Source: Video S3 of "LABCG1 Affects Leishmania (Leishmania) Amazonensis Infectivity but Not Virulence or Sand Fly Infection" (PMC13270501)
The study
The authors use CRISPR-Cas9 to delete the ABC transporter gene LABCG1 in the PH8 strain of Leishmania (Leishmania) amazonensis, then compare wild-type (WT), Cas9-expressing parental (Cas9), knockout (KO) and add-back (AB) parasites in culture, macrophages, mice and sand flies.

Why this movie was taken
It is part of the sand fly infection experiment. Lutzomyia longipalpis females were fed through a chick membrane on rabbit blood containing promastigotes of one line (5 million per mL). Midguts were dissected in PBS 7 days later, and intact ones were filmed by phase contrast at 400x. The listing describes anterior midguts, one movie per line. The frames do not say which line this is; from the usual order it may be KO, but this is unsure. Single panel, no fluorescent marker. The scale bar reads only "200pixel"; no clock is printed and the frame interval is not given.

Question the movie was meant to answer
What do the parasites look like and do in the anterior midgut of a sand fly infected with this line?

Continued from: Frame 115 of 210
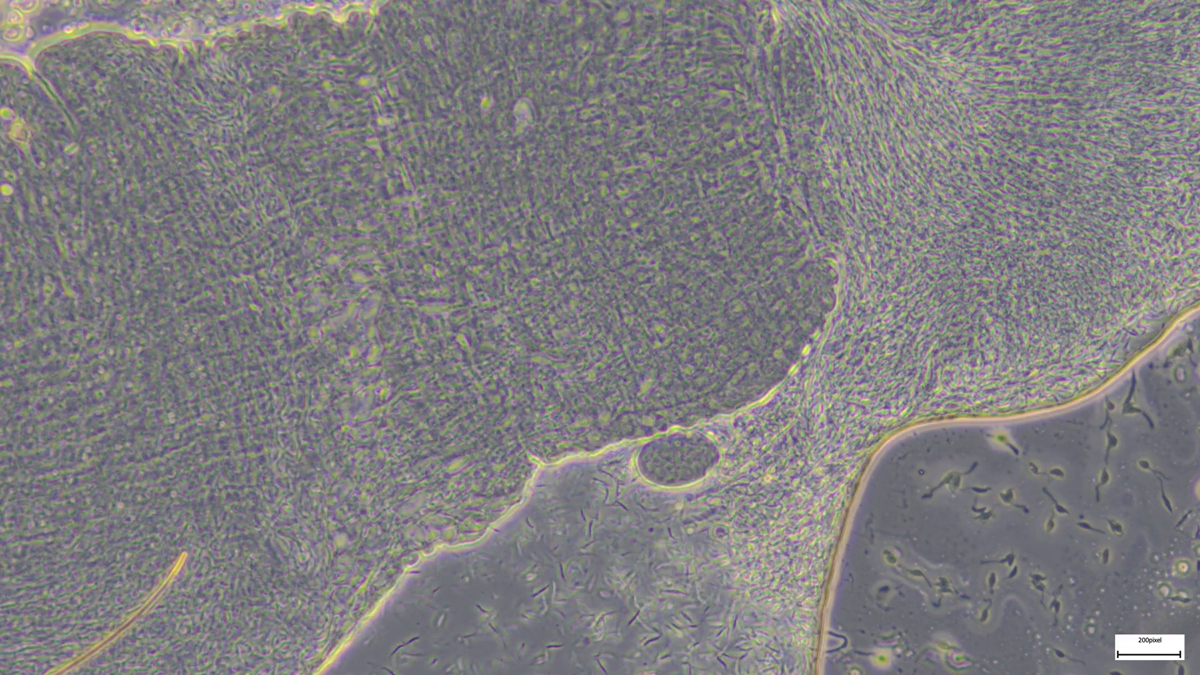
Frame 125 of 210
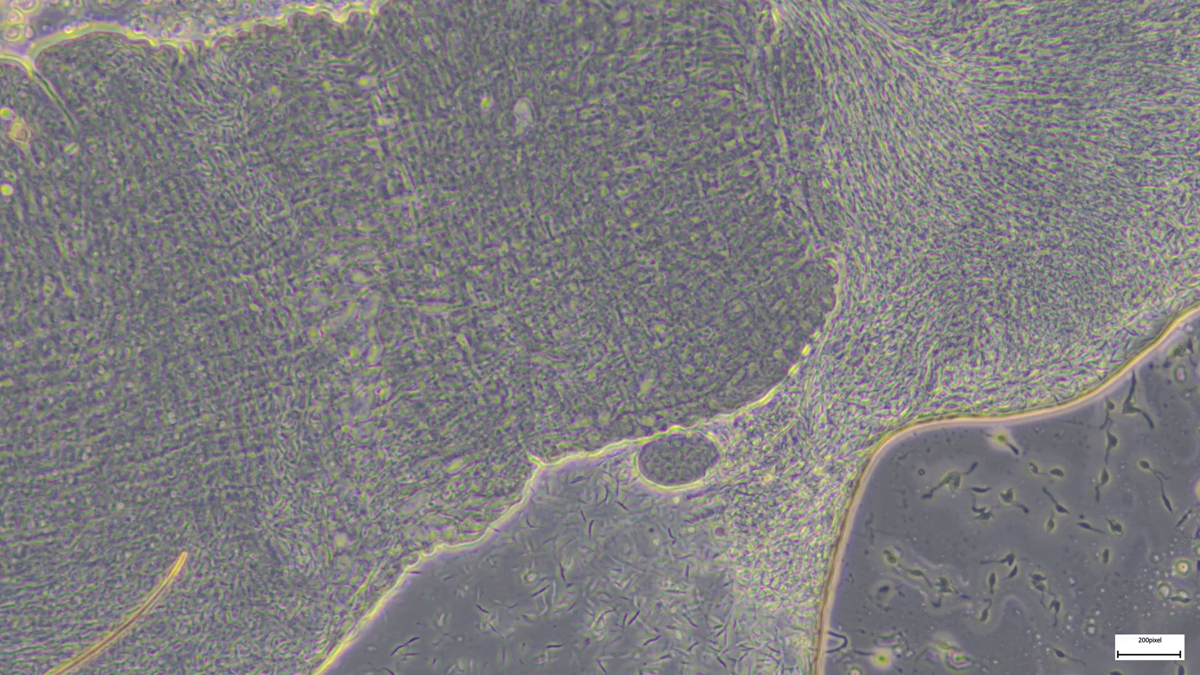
The promastigotes keep swimming or turning one by one, and the infection enters no new phase. In the strip between the gut wall and the oval body, the bowed cell beside the oval is still there and still curved, as are its straight neighbour, the oblique cell and the V-shaped pair. Around them, paler cells come and go at separate angles. The curvature therefore lasts far longer than the few frames in which free cells reorient, which favours a cell held in a bent posture, or flexing slowly while attached at some point, over a swimmer caught turning. No advance on the tissue is visible.

A long cell off the lower gut edge also keeps its place and tilt while others near it are exchanged, so it is probably stuck or inactive. The two dark rods below the oval persist, still rather faint.

The stream inside the gut moves on along its channel. The deep sheet stays aligned, and the gut wall does not contract.

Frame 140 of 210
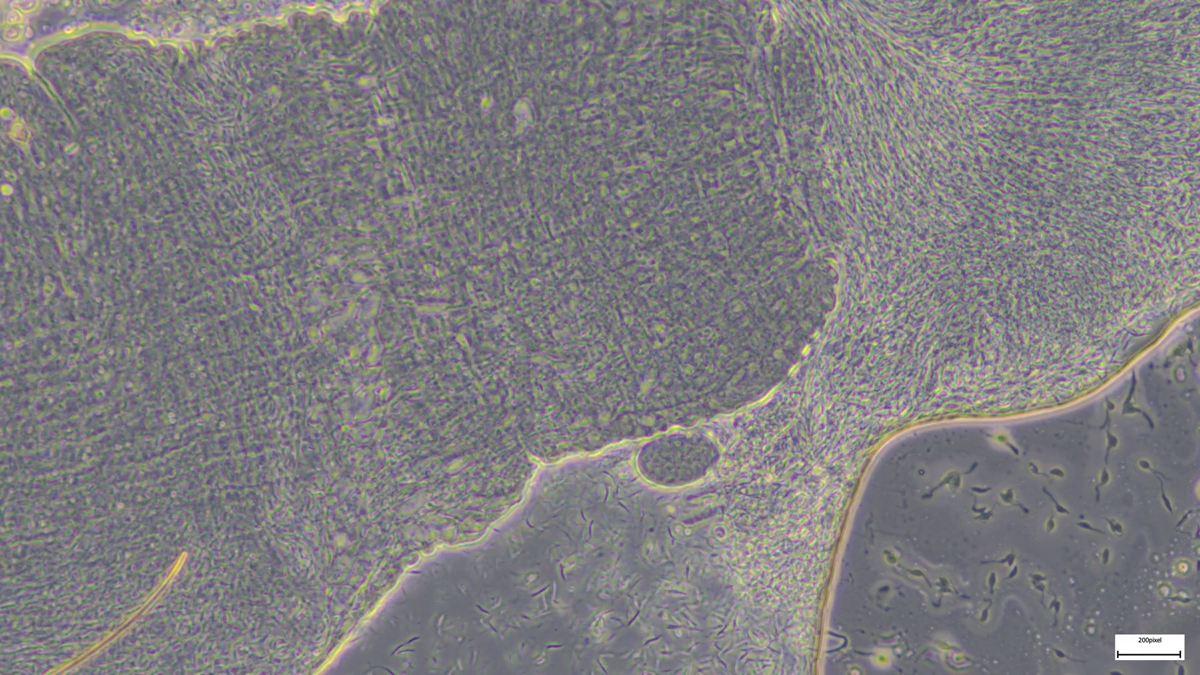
The promastigotes keep swimming or turning individually, with no new phase in the infection. In the strip between the gut wall and the oval body, pale slender cells are exchanged again, while the bowed cell beside the oval, its straight neighbour, the oblique cell and the V-shaped pair remain in place. The same curved individual has thus stayed put rather than left and returned, so its bend is no measure of how often swimmers flex.

The two dark rods below the oval regain darker outlines by the end while the gut edge stays equally sharp, and short notches show along the clearer rod. The notches do not travel along it as a beat would. Neighbouring or overlying parasites probably produce them against a fixed strand or bundle.

Inside the gut, the stream carries parasites onward in the same direction by nearly half a body length in mid-channel. The long cell off the lower gut edge still holds its place and tilt, the deep sheet stays aligned, and the gut wall does not contract.

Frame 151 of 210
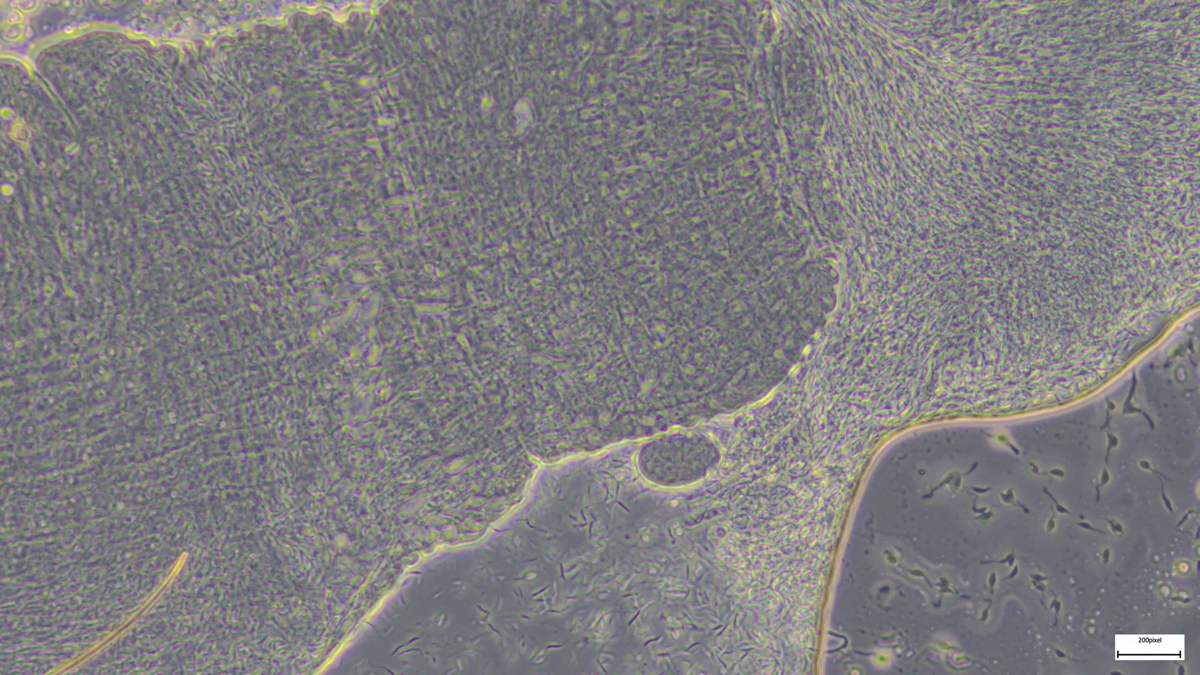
The promastigotes continue to swim or turn individually, with no new phase in the infection. In the strip between the gut wall and the oval body, the bowed cell and its held neighbours keep their places. By the end, a few more dark cells lie close around the V-shaped pair at different angles. They share no heading, so this looks like a chance encounter of swimmers with held cells rather than the flagella-inward rosettes that *Leishmania* promastigotes can form.

The two dark rods below the oval stay distinct for much of the interval. Late on, slender curved outlines lie across the clearer rod and break up its contrast while the gut edge remains sharp, as expected if free parasites pass over a fixed structure.

The stream inside the gut continues in the same direction. The long cell off the lower gut edge still holds its place, the deep sheet keeps its alignment, and the gut wall does not contract. Persistent motility still says nothing specific about LABCG1.

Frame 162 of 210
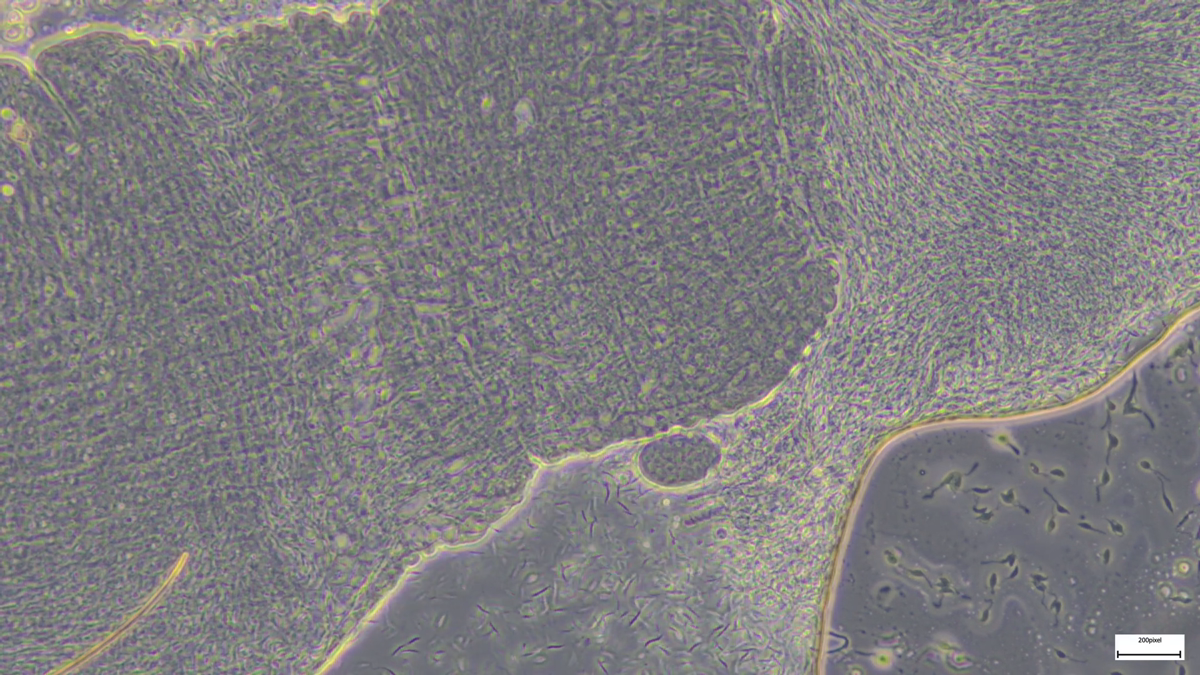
The promastigotes keep swimming or turning one by one, and the infection enters no new phase. In the strip between the gut wall and the oval body, free cells are exchanged at changing angles. The extra cells around the V-shaped pair have mostly gone by the end, while the pair itself, the oblique cell and the two cells beside the oval remain. This contrast separates brief visitors from held individuals.

The two dark rods below the oval regain distinct outlines after the overlying cells clear. They return in exactly the same place and alignment, as a fixed strand or bundle should. Nearby, a bright round body edges farther along the oval toward the pool by about a third of a body length, so loose objects still drift there.

The stream inside the gut runs on. Late in the interval the whole preparation, including the stranded cells beyond the boundary, shifts very slightly together, so this is not a contraction of the gut. The deep sheet stays aligned.

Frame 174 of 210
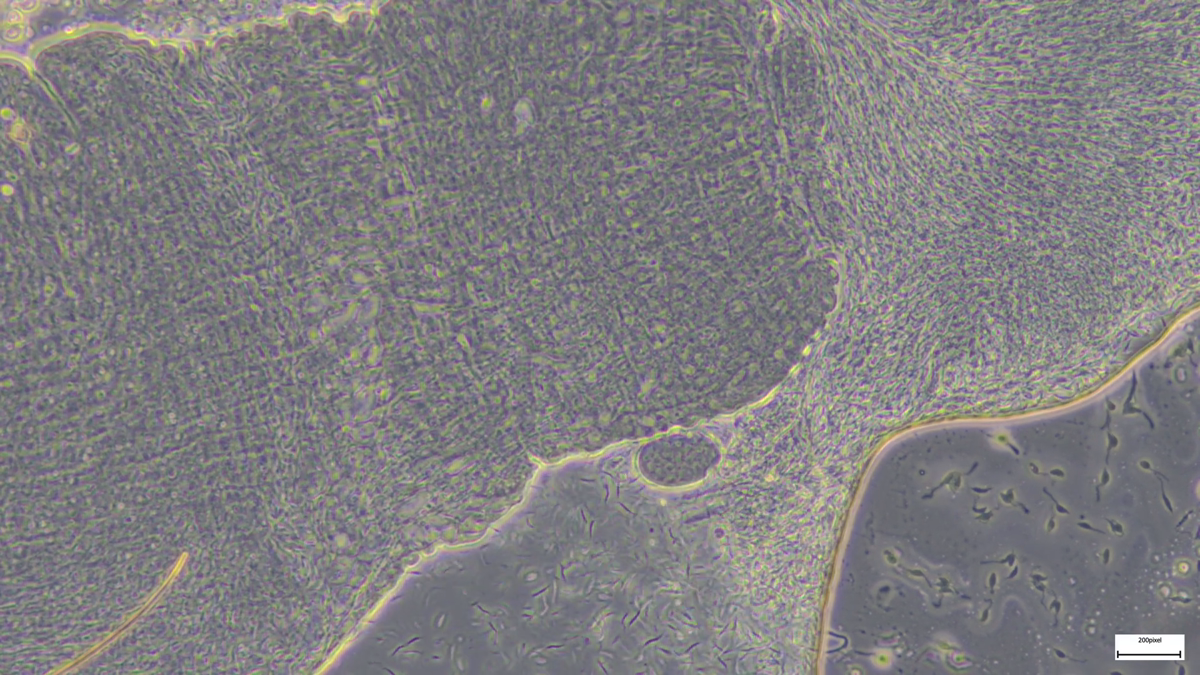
The promastigotes keep swimming or turning individually, with no new phase in the infection. Free slender cells in the pool are again exchanged without a shared heading. The bowed cell beside the oval stays in the same place throughout, as do its neighbours, so it is held or only slowly flexing, and curvature in this pool is not always brief.

The two dark rods below the oval are clear early and slightly fainter by the end, within their usual range. The round body beside them remains a dark ring, much as before. A bright round body drifts a further third to half of a body length along the oval toward the pool. Loose bodies thus move slowly one way there, perhaps with a weak current or pushed by beating cells, while the rods do not.

Inside the gut, the stream continues. Gut and stranded cells jolt slightly together, which is movement of the preparation; the wall itself does not contract. The deep sheet stays aligned.

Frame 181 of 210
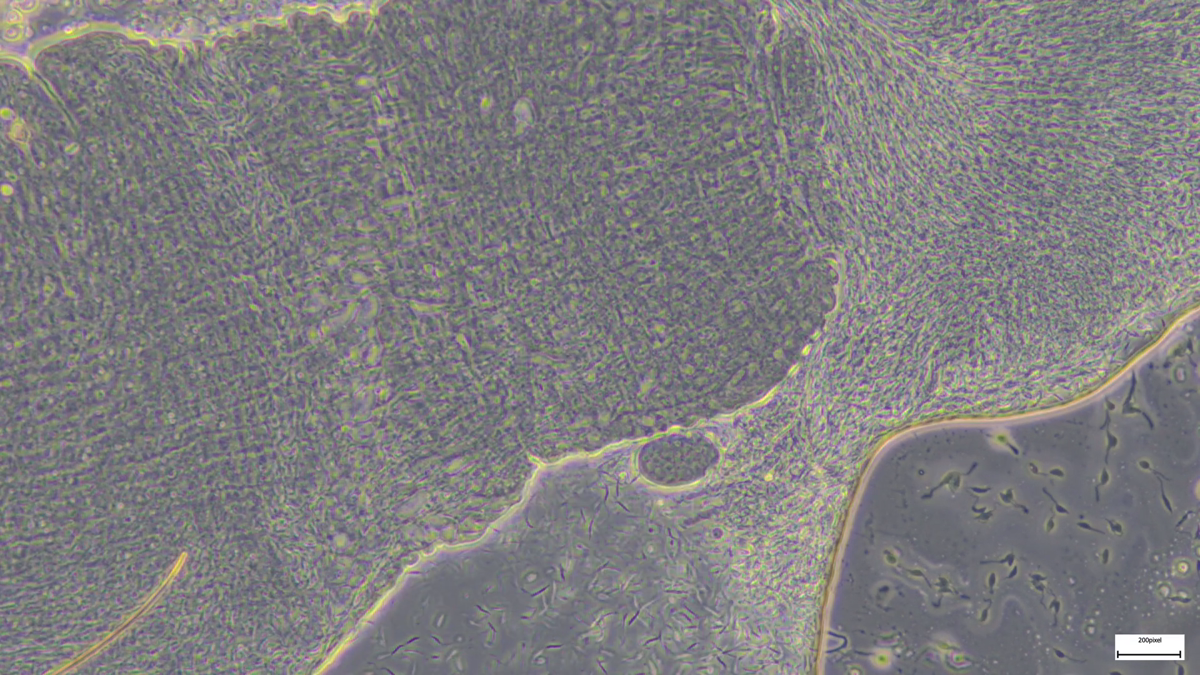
The promastigotes keep swimming or turning individually, and the infection enters no new phase. In the sparse pool, many free cells are replaced at new angles with no shared heading, while the strip between the gut wall and the oval body stays lightly occupied. Several dark cells there, including the V-shaped pair and the bowed cell, keep their places and vary only a little in sharpness or curvature. These are probably parasites stuck to the glass or flexing on the spot, in a population that mixes mobile and held cells.

The two dark rods below the oval keep their place and alignment, with little change in contrast, and the round body beside them stays a dark ring.

Inside the gut, the stream still carries parasites along its channel. The deep sheet stays aligned and the gut wall does not contract, so the reshuffling in the pool still points to the parasites' own motility, and the stream to a flow with another cause.

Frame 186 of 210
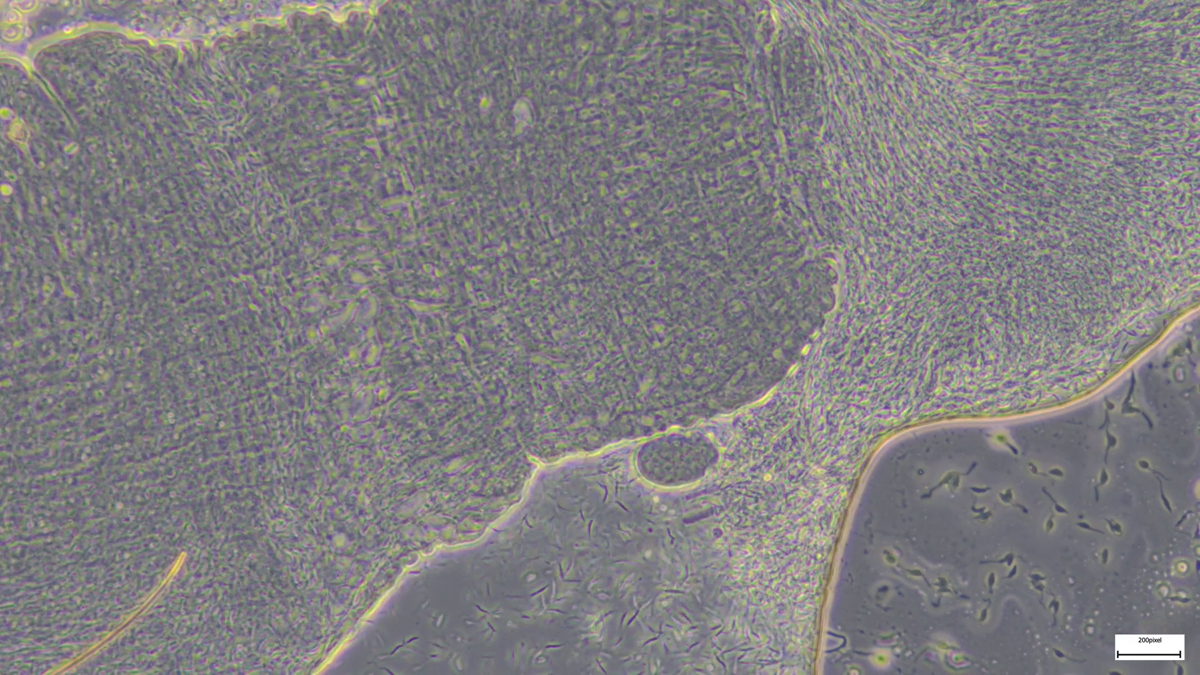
The promastigotes keep swimming or turning individually, and the infection shows no new phase. In the strip between the gut wall and the oval body, free cells are exchanged around the same held ones. A few more short, separately angled cells show by the end, within the fluctuation seen before, and they form no front.

The two dark rods below the oval become clearer again without changing place or alignment, while the round body beside them stays a dark ring. Passing cells clearing from in front of the rods would be enough to explain this.

The stream inside the gut continues over this short interval. The deep sheet stays aligned and the gut wall does not contract. Motility continues, but it still says nothing specific about LABCG1.

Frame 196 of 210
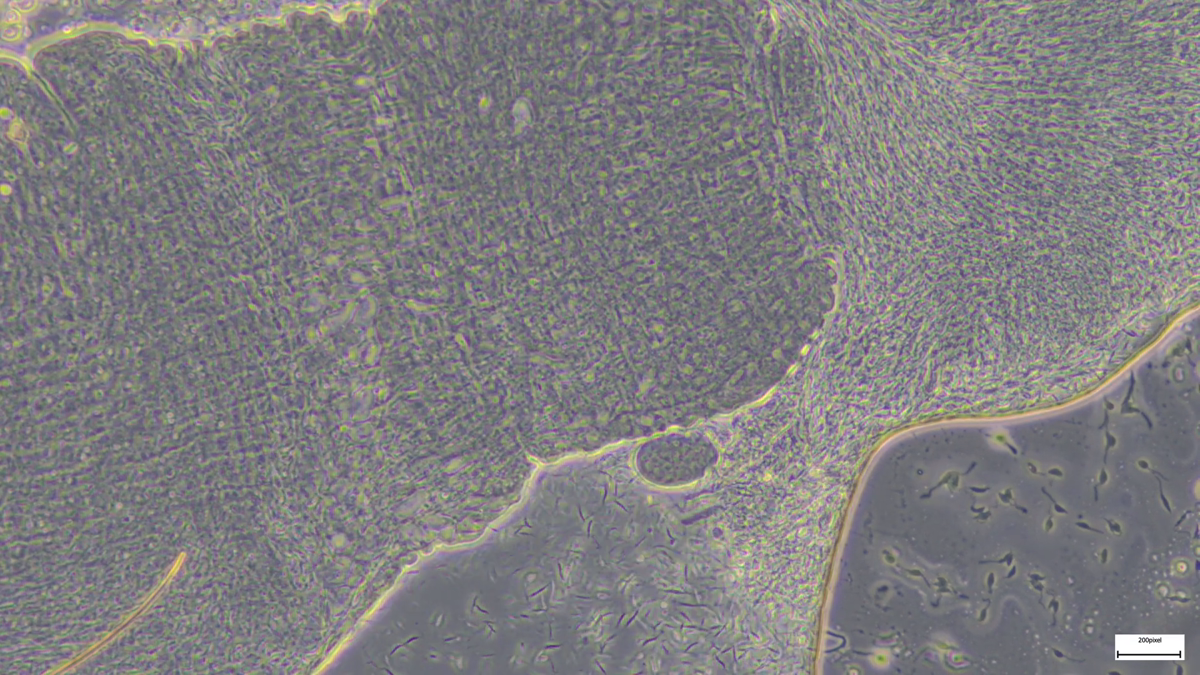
The promastigotes keep swimming or turning individually, and the infection shows no new phase. In the sparse pool, free cells are exchanged at changing angles with no shared heading. The strip between the gut wall and the oval body holds few swimmers by the end, which exposes the held cells there: the V-shaped pair, the oblique cell, and the bowed and straight cells beside the oval, all still in place. Its varying fullness is turnover of swimmers, not accumulation at the tissue.

The two dark rods below the oval are dark and aligned through most of the interval, with free cells nearby being replaced.

Inside the gut, the stream carries parasites on in the same direction. The whole preparation again shifts slightly as one, stranded cells included, while the tissue itself shows no contraction. The long cell off the lower gut edge still holds its place, and the deep sheet stays aligned. Peristalsis therefore moves neither the pool cells nor the stream.

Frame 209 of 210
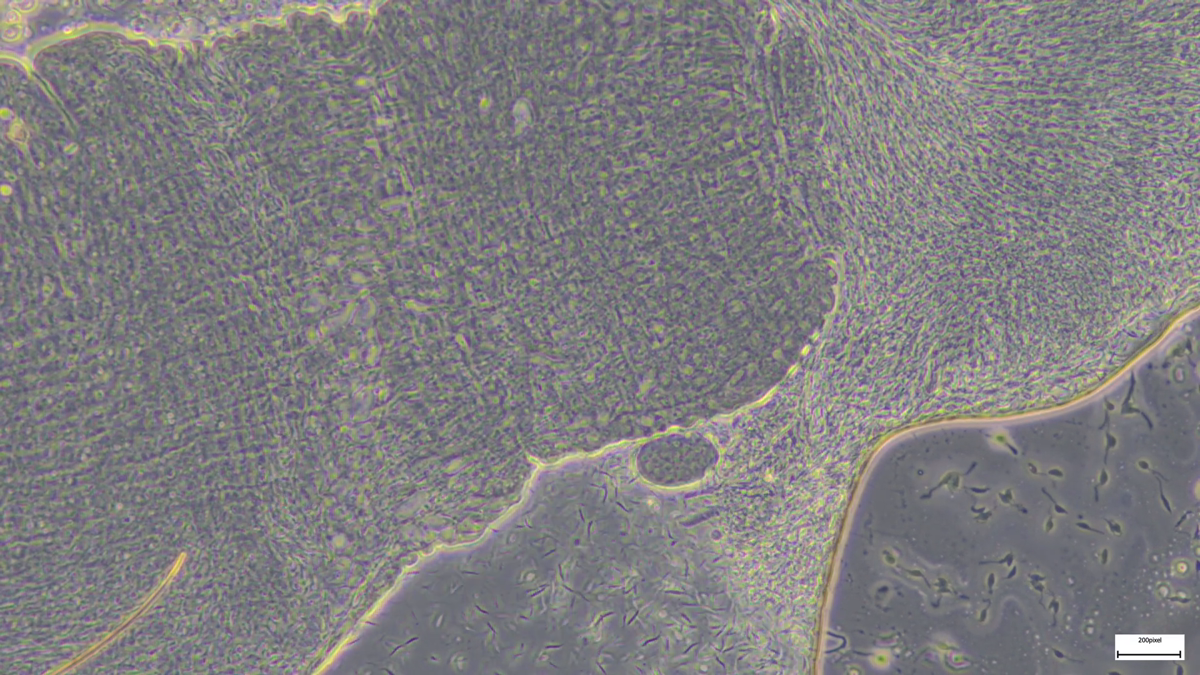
The promastigotes keep swimming or turning individually to the end of the movie, and the infection enters no new phase. Free cells in the sparse pool are exchanged without a shared heading, and the strip between the gut wall and the oval body still holds the same dark cells among them. The two rods below the oval keep their place but end fainter. A small round body just under the oval brightens about midway and then dims while the gut edge stays sharp, so small local shifts in depth continue, probably from nearby beating cells. The long cell off the lower gut edge, the deep sheet and the stranded cells stay as they were. The gut wall has not contracted.

Overall, this gut carries a dense day-7 infection with swimmers in the pool, held cells, a nearly immobile deep sheet, and a one-way stream inside the gut that probably carries parasites passively. If the line is KO, losing LABCG1 does not abolish survival or motility here; metacyclic maturation, attachment and transmission remain untested, and any quantitative defect needs the other lines.

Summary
This dissected *Lutzomyia longipalpis* midgut carries a dense day-7 *Leishmania* infection. In permissive flies, promastigotes have usually escaped the digested blood meal by then, and they multiply, attach and partly mature toward the stomodeal valve; none of these steps is seen here. Slender cells, most likely promastigotes, form a locally aligned sheet beside the probable gut wall and thin into a sparse pool. From frame 12 on, free pool cells change place and angle within two or three frames without a shared heading, best explained by flagellar swimming, though beating is unresolved. About twenty sharp, dark cells among them hold their places for nearly the whole movie, probably on the glass. Inside the gut, a stream of slender parasites moves one way along a narrow channel from start to end, roughly one body length every 20–70 frames, past a wall that does not contract. The strip between gut wall and oval body fluctuates in occupancy without a trend. The deep sheet hardly changes, its pool-side edge is restless, and cells beyond the smooth boundary never move relative to the tissue. No clock is given, so no true speeds follow.

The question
The movie answers partly. Appearance is clear at frame 1: abundant slender parasites, crowded and aligned beside the tissue, separate in the pool. Behaviour is best shown by comparing frames 1, 61, 115, 174 and 209 in the pool, and by following consecutive frames inside the gut: swimmers, held cells and carried cells coexist. The movie does not show attachment to epithelium, division or metacyclic maturation, and it cannot securely separate lumen from leaked contents. The line is unconfirmed. If it is KO, parasites lacking LABCG1 can survive and move here at day 7. That matters because paralysed *Leishmania mexicana* fail to colonise this fly (PMC6615630), whereas loss of LABCG1 and LABCG2 together in *L. major* reduced metacyclic formation and altered lipophosphoglycan without slowing growth in culture (PMC5450059). The other three movies of the set also show dense, aligned sheets with free cells at their margins, so density alone does not mark this gut; one gut per movie cannot rank the lines.

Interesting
1. The stream inside the gut flows one way, fastest in mid-channel, with side currents joining it. Stationary striations show through it, so it probably runs in the lumen. I am sure of the movement and direction, fairly sure that fluid carries the cells, and unsure of the driver; pressure on a flattened or leaking gut is my guess. Similar one-way movement within the gut is visible in at least one other movie of the set. Test: add inert beads, vary the coverslip pressure, and compare with killed parasites.

2. The deep sheet keeps its local alignment, almost cell for cell, while its edge next to the pool turns over. Crowding of elongated cells may order and immobilise them, with secreted gel, known from other *Leishmania* infections (PMC3533922), perhaps helping. I am sure of the difference, unsure of the cause. Test: map orientation and movement against cell density, stain for proteophosphoglycan, and dilute the cells.

3. Two parallel dark rods below the oval body never move, and the clearer is about twice as long and two to three times as thick as a promastigote. Their contrast varies mostly, I think, because free parasites cross them (for example, frames 148–151). They may be tissue strands or bundled cells. Test: membrane, flagellar and muscle labels, imaged through depth.

4. Cells beyond the smooth boundary stay fixed and look broader than pool cells. They may be stranded and flattened in a thin film, dead, or another promastigote form; stranding is my guess. Test: viability dye, rewetting, and stage markers such as SHERP.

